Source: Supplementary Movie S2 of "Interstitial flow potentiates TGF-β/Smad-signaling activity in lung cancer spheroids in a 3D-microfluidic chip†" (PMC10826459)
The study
The authors embed spheroids of A549 human lung adenocarcinoma cells in a gelatin methacryloyl (gelMA) hydrogel inside a three-channel microfluidic chip. They test how slow fluid flow through the gel (interstitial flow) and added TGF-β, separately and together, affect Smad signalling, vimentin expression and cell motion.

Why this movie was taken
It is one of a pair comparing spheroids given TGF-β with and without interstitial flow. This one is most likely the no-flow condition (pressure difference 0 mbar) with 10 ng/mL TGF-β. A single bright-field view shows one spheroid in 5 wt% gelMA. The cells carry GFP (Smad activity) and RFP (vimentin) reporters, but no fluorescence is shown here. Images were taken every 1 h; the printed clock runs from 0 to 66 hours. Scale bar 100 µm.

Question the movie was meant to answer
Do cells at the spheroid edge move over the recording, and if so, where and how much?

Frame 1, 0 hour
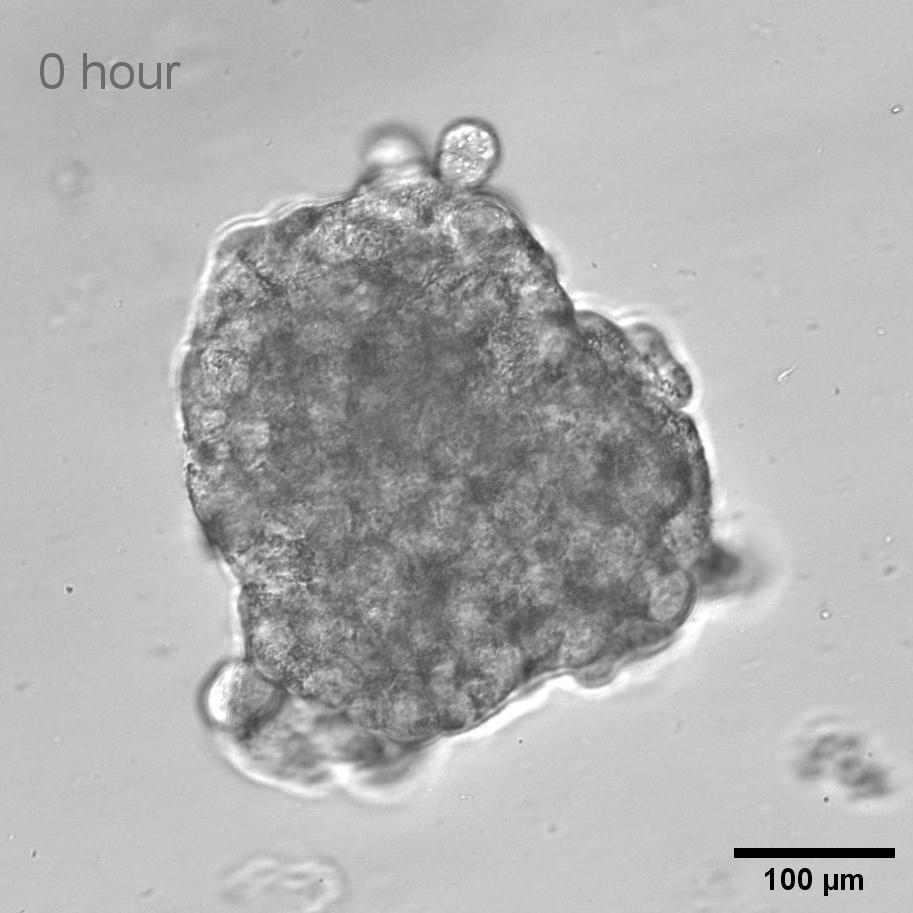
A549 cells, a lung adenocarcinoma line of epithelial origin, are packed here into a compact spheroid about 330 µm wide and 390 µm long, counting the cells at its end, held together by cell-cell adhesion and enclosed in gelMA. The dense, multilayered core scatters enough light to hide most individual cells, so the margin is where behaviour can be read. GelMA keeps gelatin's integrin-binding RGD sites (PMC6165498) and can be cut by proteases, but its crosslinked mesh is generally much finer than a cell, so a cell leaving the spheroid would probably have to degrade the gel, deform it or use a gap at the interface.

In other work, TGF-β activates receptor kinases that phosphorylate Smad2/3. These enter the nucleus with Smad4 and drive a partial or full epithelial-mesenchymal transition, with weaker junctions, more vimentin and greater motility. Probably without flow, TGF-β would reach the cells mainly by diffusion, so the test is whether it can mobilise edge cells by itself.

At 0 h the edge cells show no invasive morphology: the border is mostly smooth and sharp, without elongated protrusions into the gel. Rounded cells sit on one end of the spheroid, and lobes of loosely attached cells bulge elsewhere. These were already there at the start, so they are not evidence of migration. Bright-field cannot show Smad activity or vimentin.

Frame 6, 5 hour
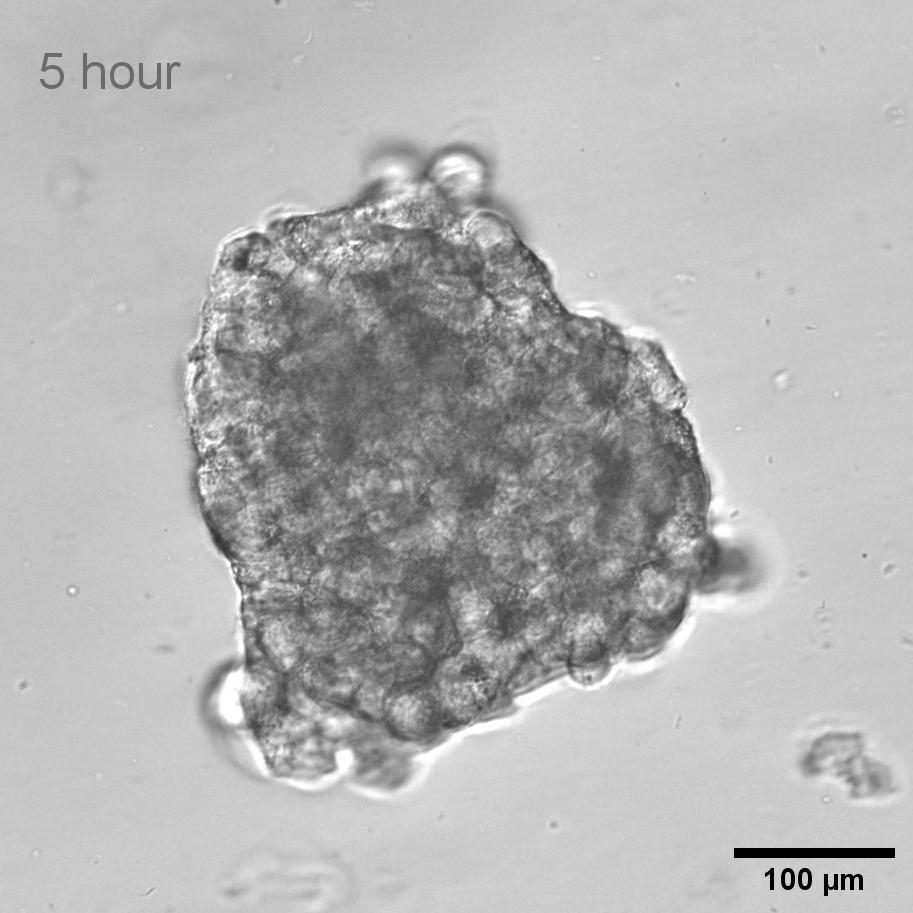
The spheroid drew slightly inward over these 5 h, with no sign of cells spreading into the gel. One of the two rounded cells on the end of the spheroid shifted about 10-15 µm toward the main mass, mostly in the first 3 h, while debris in the gel barely moved. The loose lobe at the opposite end shrank back, and part of the flank retreated by several micrometres. Cadherin adhesion and actomyosin tension probably pull loose cells into the aggregate, though relaxation of the gel after embedding could contribute. A focus shift makes some edge cells look rounder and more distinct, so their bumpy outlines are not good evidence of weakened junctions, and the apparent shrinkage is approximate.

No edge cell has elongated or extended a protrusion into the gelMA. That does not mean TGF-β failed to act: in other work Smad2/3 is phosphorylated within about an hour, whereas EMT-linked shape change and motility usually take a day or more.

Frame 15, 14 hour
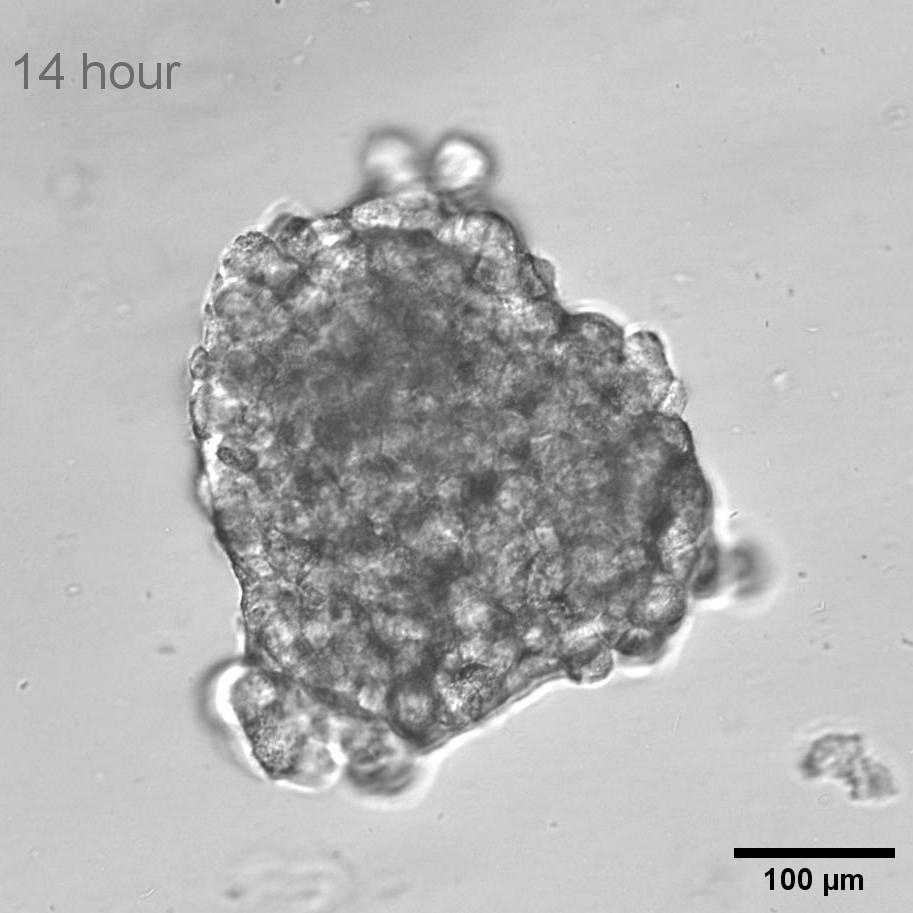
The edge cells are becoming more individually rounded while staying attached, so the spheroid surface is changing without invasion. From about 8 h on, the fairly smooth upper border and both flanks break up into cell-sized bumps, and a small rounded cell comes to stand out at the notch on one flank by 10-11 h. Nearby gel debris stays put and looks equally sharp, so focus alone is now a weaker explanation for bumpy outlines than I suggested at 5 h.

Surface cells are probably shifting the balance between cortical tension, which rounds a cell, and cadherin adhesion, which flattens neighbours together. TGF-β could weaken those junctions on this timescale, but mitotic rounding, stress or early death could look similar.

The early inward drift has not continued: the two end cells have moved back out by roughly 5-8 µm, and the loose lobe opposite bulges slightly more. The overall outline hardly grows, and no cell elongates into the gelMA or detaches.

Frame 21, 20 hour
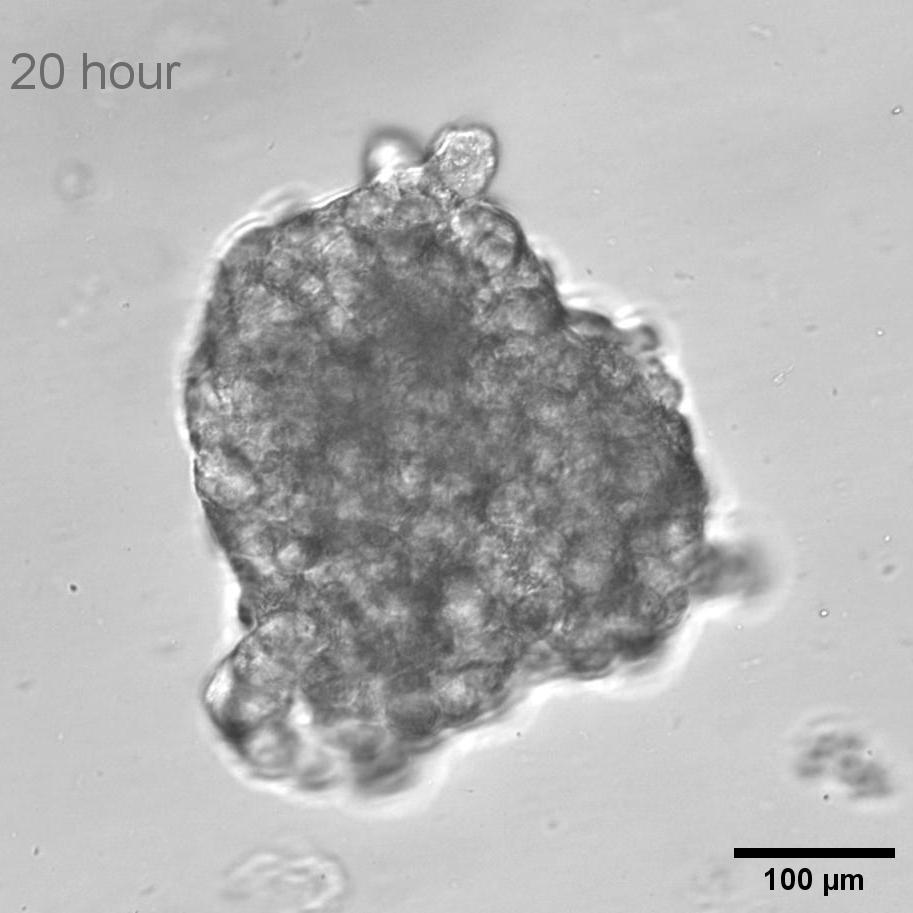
The spheroid remains cohesive and does not invade the gel: through 20 h its flanks and overall outline stay nearly in place, and no cell detaches. The loose lobe opposite the two end cells opens up instead. Between 15 and 17 h a bright cleft lengthens inward between its cells and the main mass while the gel debris stays equally sharp, so these cells are probably attached by only part of their surface.

One of the two cells at the spheroid's end may be changing shape. It looks less round from about 16-18 h, then appears as a broad, angular body joined to the spheroid. It has not clearly advanced, so this could be early spreading driven by integrin adhesion and actin remodelling, or a different optical section through a cell or small cluster.

The change at 18-19 h is mainly a focal shift, since the debris clump blurs as other objects sharpen. The loose lobe then looks continuous with the main mass, but its outer edge has barely moved, so fusion is unproven. Much of the cell-sized bumpiness also fades, but with the plane changed this does not show that the cells flattened; junction weakening stays possible and untested. Any TGF-β response has yet to become visible migration.

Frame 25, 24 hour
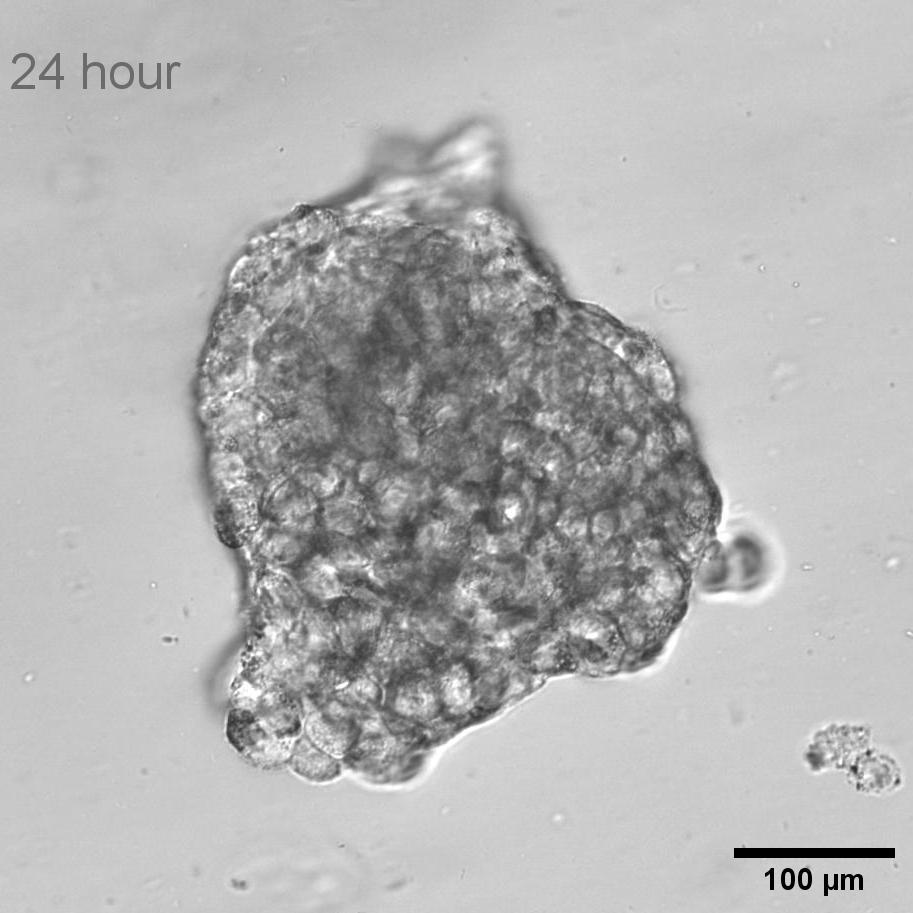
The spheroid stays cohesive, with no detectable invasion of the gelMA at 24 h. From 20 to 23 h its flanks hold their positions, so adhesion between cells and confinement by the gel probably still outweigh any motility TGF-β has induced. Single cells do remodel. At the end, by 23 h the rounded cell has flattened toward the spheroid, while its broader neighbour looks more oval but has not advanced its tip. In the loose lobe, a cell beside the notch changes from rounded at 20 h to a striated fan shape by 22-23 h, as if spreading under tension. These could be cortical remodelling and partial reintegration, but not outward migration.

The abrupt change at 24 h is mostly a jump to another focal plane, since the gel debris sharpens as the end cells blur, so their pointed look is not evidence of protrusion. This plane shows closely packed, rounded cells, and a rounded pair, previously blurred, still against the flank. The loose lobe resolves into separate rounded cells, some dark and granular, possibly stressed or dying. That weakens the idea of its complete fusion.

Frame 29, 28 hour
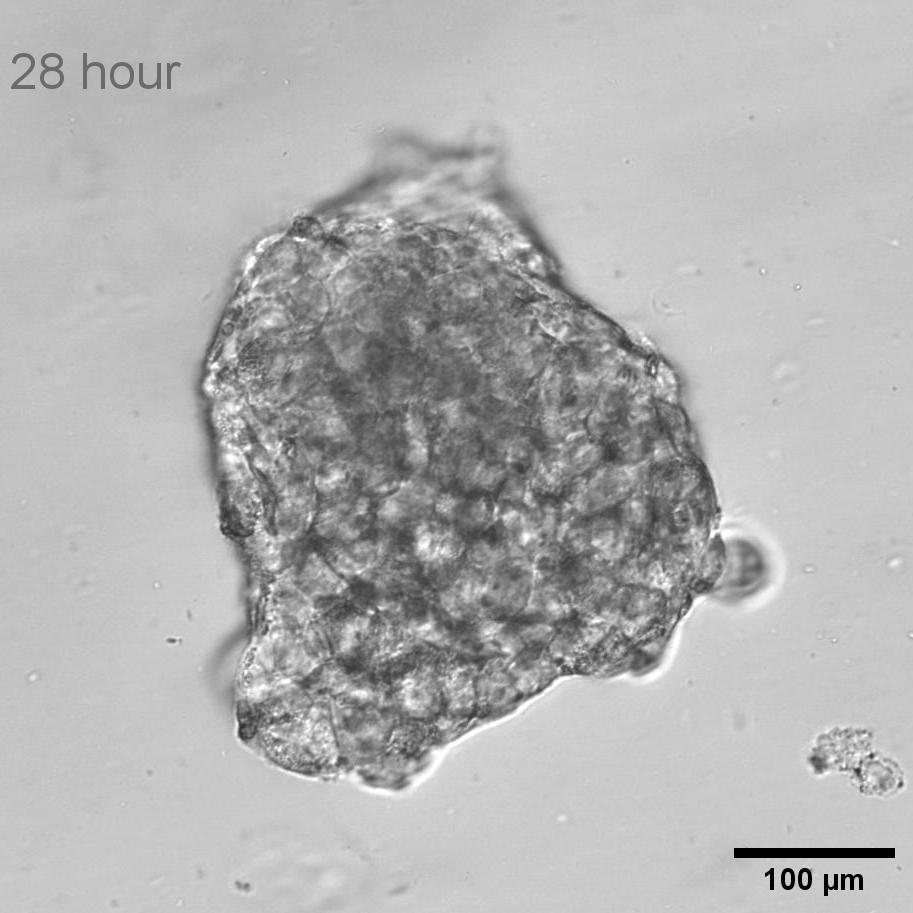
The surface cells are flattening and fitting against their neighbours, so the spheroid becomes smoother rather than invading the gelMA. In the loose lobe, the separate round cells seen at 24 h lose their bulging outlines, and by 27-28 h they share an almost continuous, taut border. The bulge and notch on the opposite upper flank also straighten. The gel debris stays sharp throughout, so focus alone does not explain this. It now favours integration of the lobe and makes widespread death there, which I raised at 24 h, less likely.

Cadherin contacts and cortical actomyosin tension probably drive the smoothing. Spreading along the surface could also reflect TGF-β-induced cytoskeletal change, but its direction is tangential, not outward. In the rounded pair on the flank, the inner cell seems to flatten against the spheroid while the outer one stays round. The end cells fade at 27-28 h, but their blurred outer edge stays about where it was relative to the gel, so this is not yet retraction. No cell enters the gel.

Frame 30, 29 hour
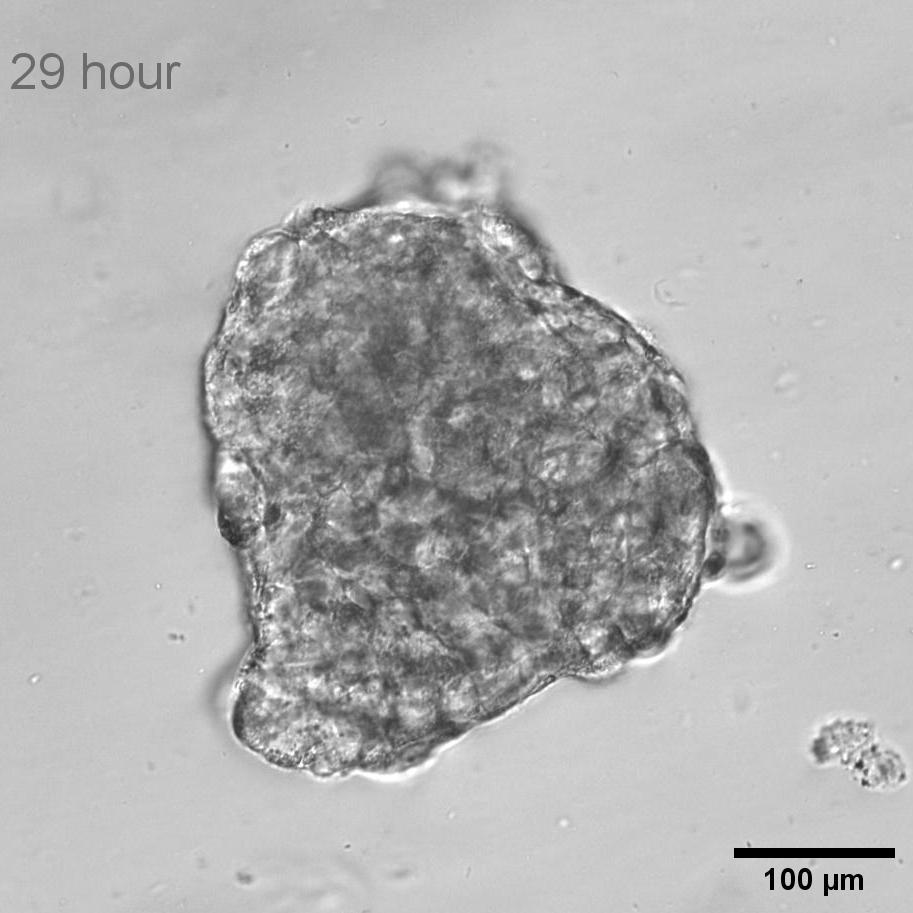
The spheroid stays compact and does not invade, while its loose-lobe border smooths further. A cell-sized bump on the border beside the lobe flattens by roughly 10 µm, leaving a more continuous edge, which fits surface cells being pulled into line by adhesion and cortical tension. The nearby debris clump also shifts about 5 µm the same way, so gel movement may account for part of this.

On the opposite flank, the outer cell of the rounded pair shifts roughly 10-15 µm along the surface toward the end cells, more than the debris does, while its inner neighbour barely moves. It stays round and attached, so it may be rolling or crawling along the interface; one interval cannot establish directed migration.

A new focal plane changes the interior texture and makes an oval cell on the other flank newly distinct. The end cells again appear as separate rounded bodies, but their outer edge now lies roughly 15 µm closer to the spheroid, even though the gel drifted outward there. They may have been drawn in by the same tension, or the new plane may cut them lower; either way they moved no farther into the gel.

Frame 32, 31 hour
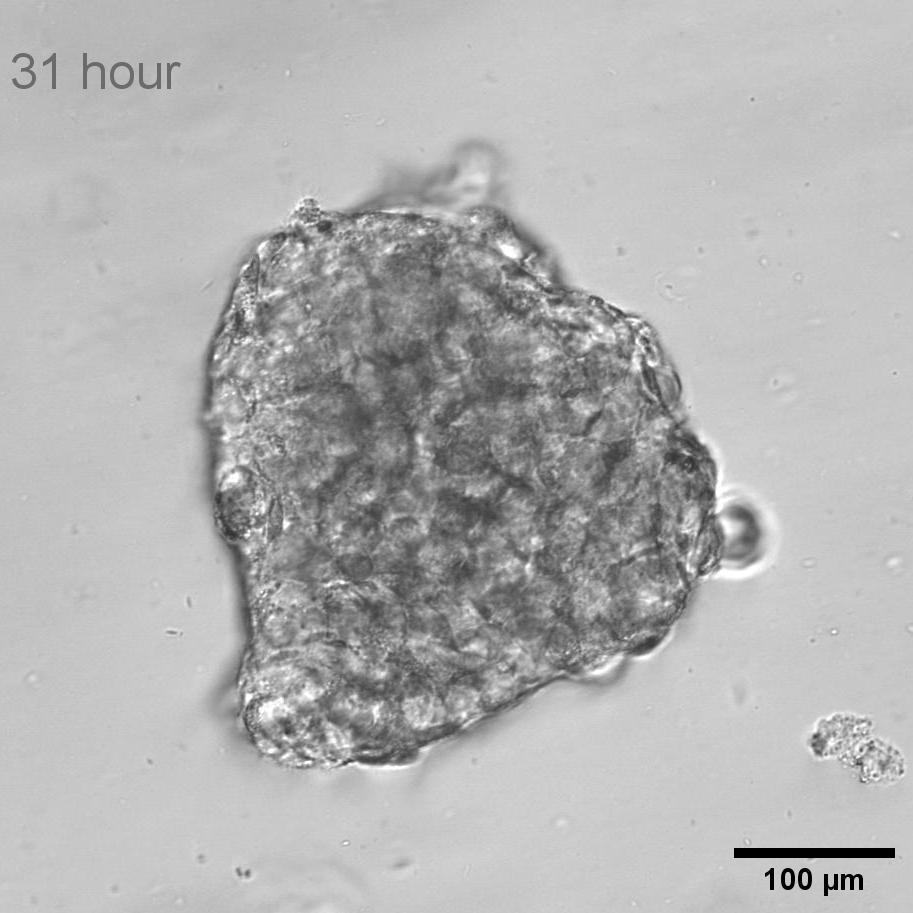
The spheroid keeps rearranging at its surface without releasing cells into the gelMA. The loose lobe draws in slightly: its side toward the oval flank cell retreats about 6 µm, mostly between 30 and 31 h, and the notch above it becomes shallower. The gel debris moves only a few micrometres in a different direction, so this is probably further compaction by adhesion and cortical tension, though the optical plane also changed.

On the opposite upper flank, rounded and oval cells now bulge from the border that straightened at 28 h, so smoothing is not uniform or permanent. The oval flank cell stays put.

The outer cell of the rounded pair shifts about 8 µm more toward the end cells, but roughly half could be shared gel drift, which weakens the case for crawling. One end cell now stands out while its neighbour looks lower; both remain blurred, so protrusion is unproven. A small granular clump becomes distinct on the border near the end cells, possibly shed cell material. TGF-β-driven invasion is still not visible.

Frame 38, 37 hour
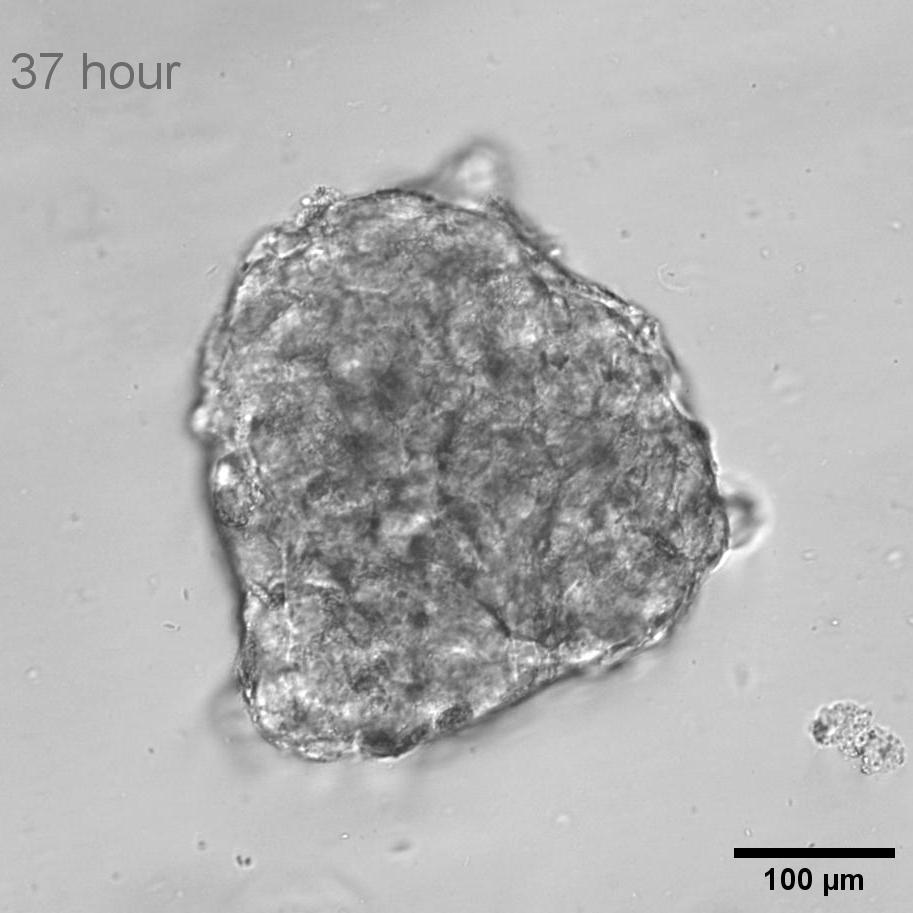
The spheroid stays cohesive, and its surface cells again fit more tightly together instead of invading. The rounded and oval cells that bulged from the upper flank at 31 h merge into a long, nearly straight border, and the bumps beside the loose lobe become shallower. Such reversible smoothing suggests that cortical tension and cadherin adhesion still pull edge cells into line.

The clearest single-cell change is in the rounded pair. From about 35 h the outer cell loses its round outline and becomes angular, with a broader base on the spheroid. It is probably spreading along or joining the surface, though focus may contribute.

The end border and the flank above the oval cell sit about 5-8 µm farther out, after allowing for an 7-8 µm gel drift. Growth, spreading or a different optical plane could explain this. The end cells now form one blurred, tapered body, but its tip has not advanced relative to the gel. No cell detaches, so TGF-β-driven invasion remains undetected.

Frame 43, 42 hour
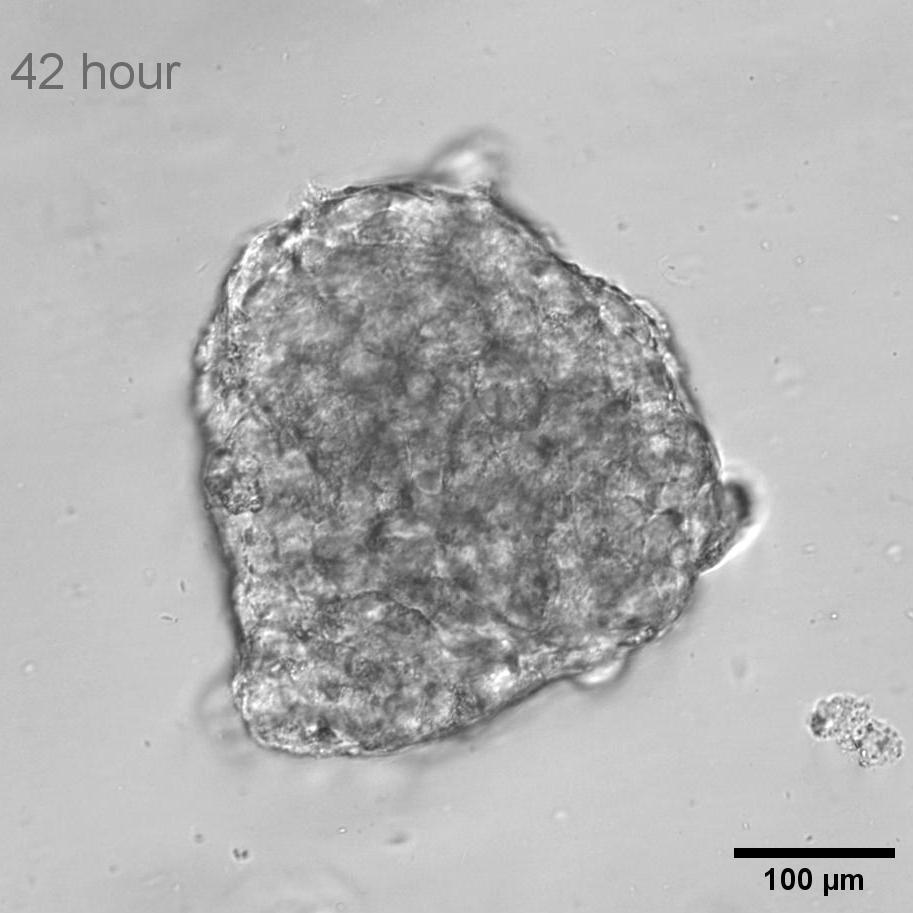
The spheroid stays cohesive, with surface cells rearranging along the edge rather than entering the gelMA. Its outline and the gel debris share a drift of about 4 µm, so the net advance is near zero. The loose lobe tightens further: dark rounded cells still visible on its border at 38 h lose their distinct bulges by 42 h, leaving a taut edge, consistent with continued adhesion and cortical tension.

A cell-sized bulge roughly 10 µm high emerges by 38-39 h on the border between this lobe and the rounded pair, and persists. It could be mitotic rounding, weakened adhesion or a cell shifting into view. A refractile sliver about 10 µm long stands at its edge at 39 h but is gone at 40 h, too brief to call an invasive process.

In the rounded pair, the outer cell darkens while a thin rim appears beside it along the spheroid. This could be tangential spreading, but focus contributes and its tip has not advanced. The oval flank cell turns irregular and granular, possibly stressed or dying. The blurred end cells gain no ground, so TGF-β has still not produced visible invasion.

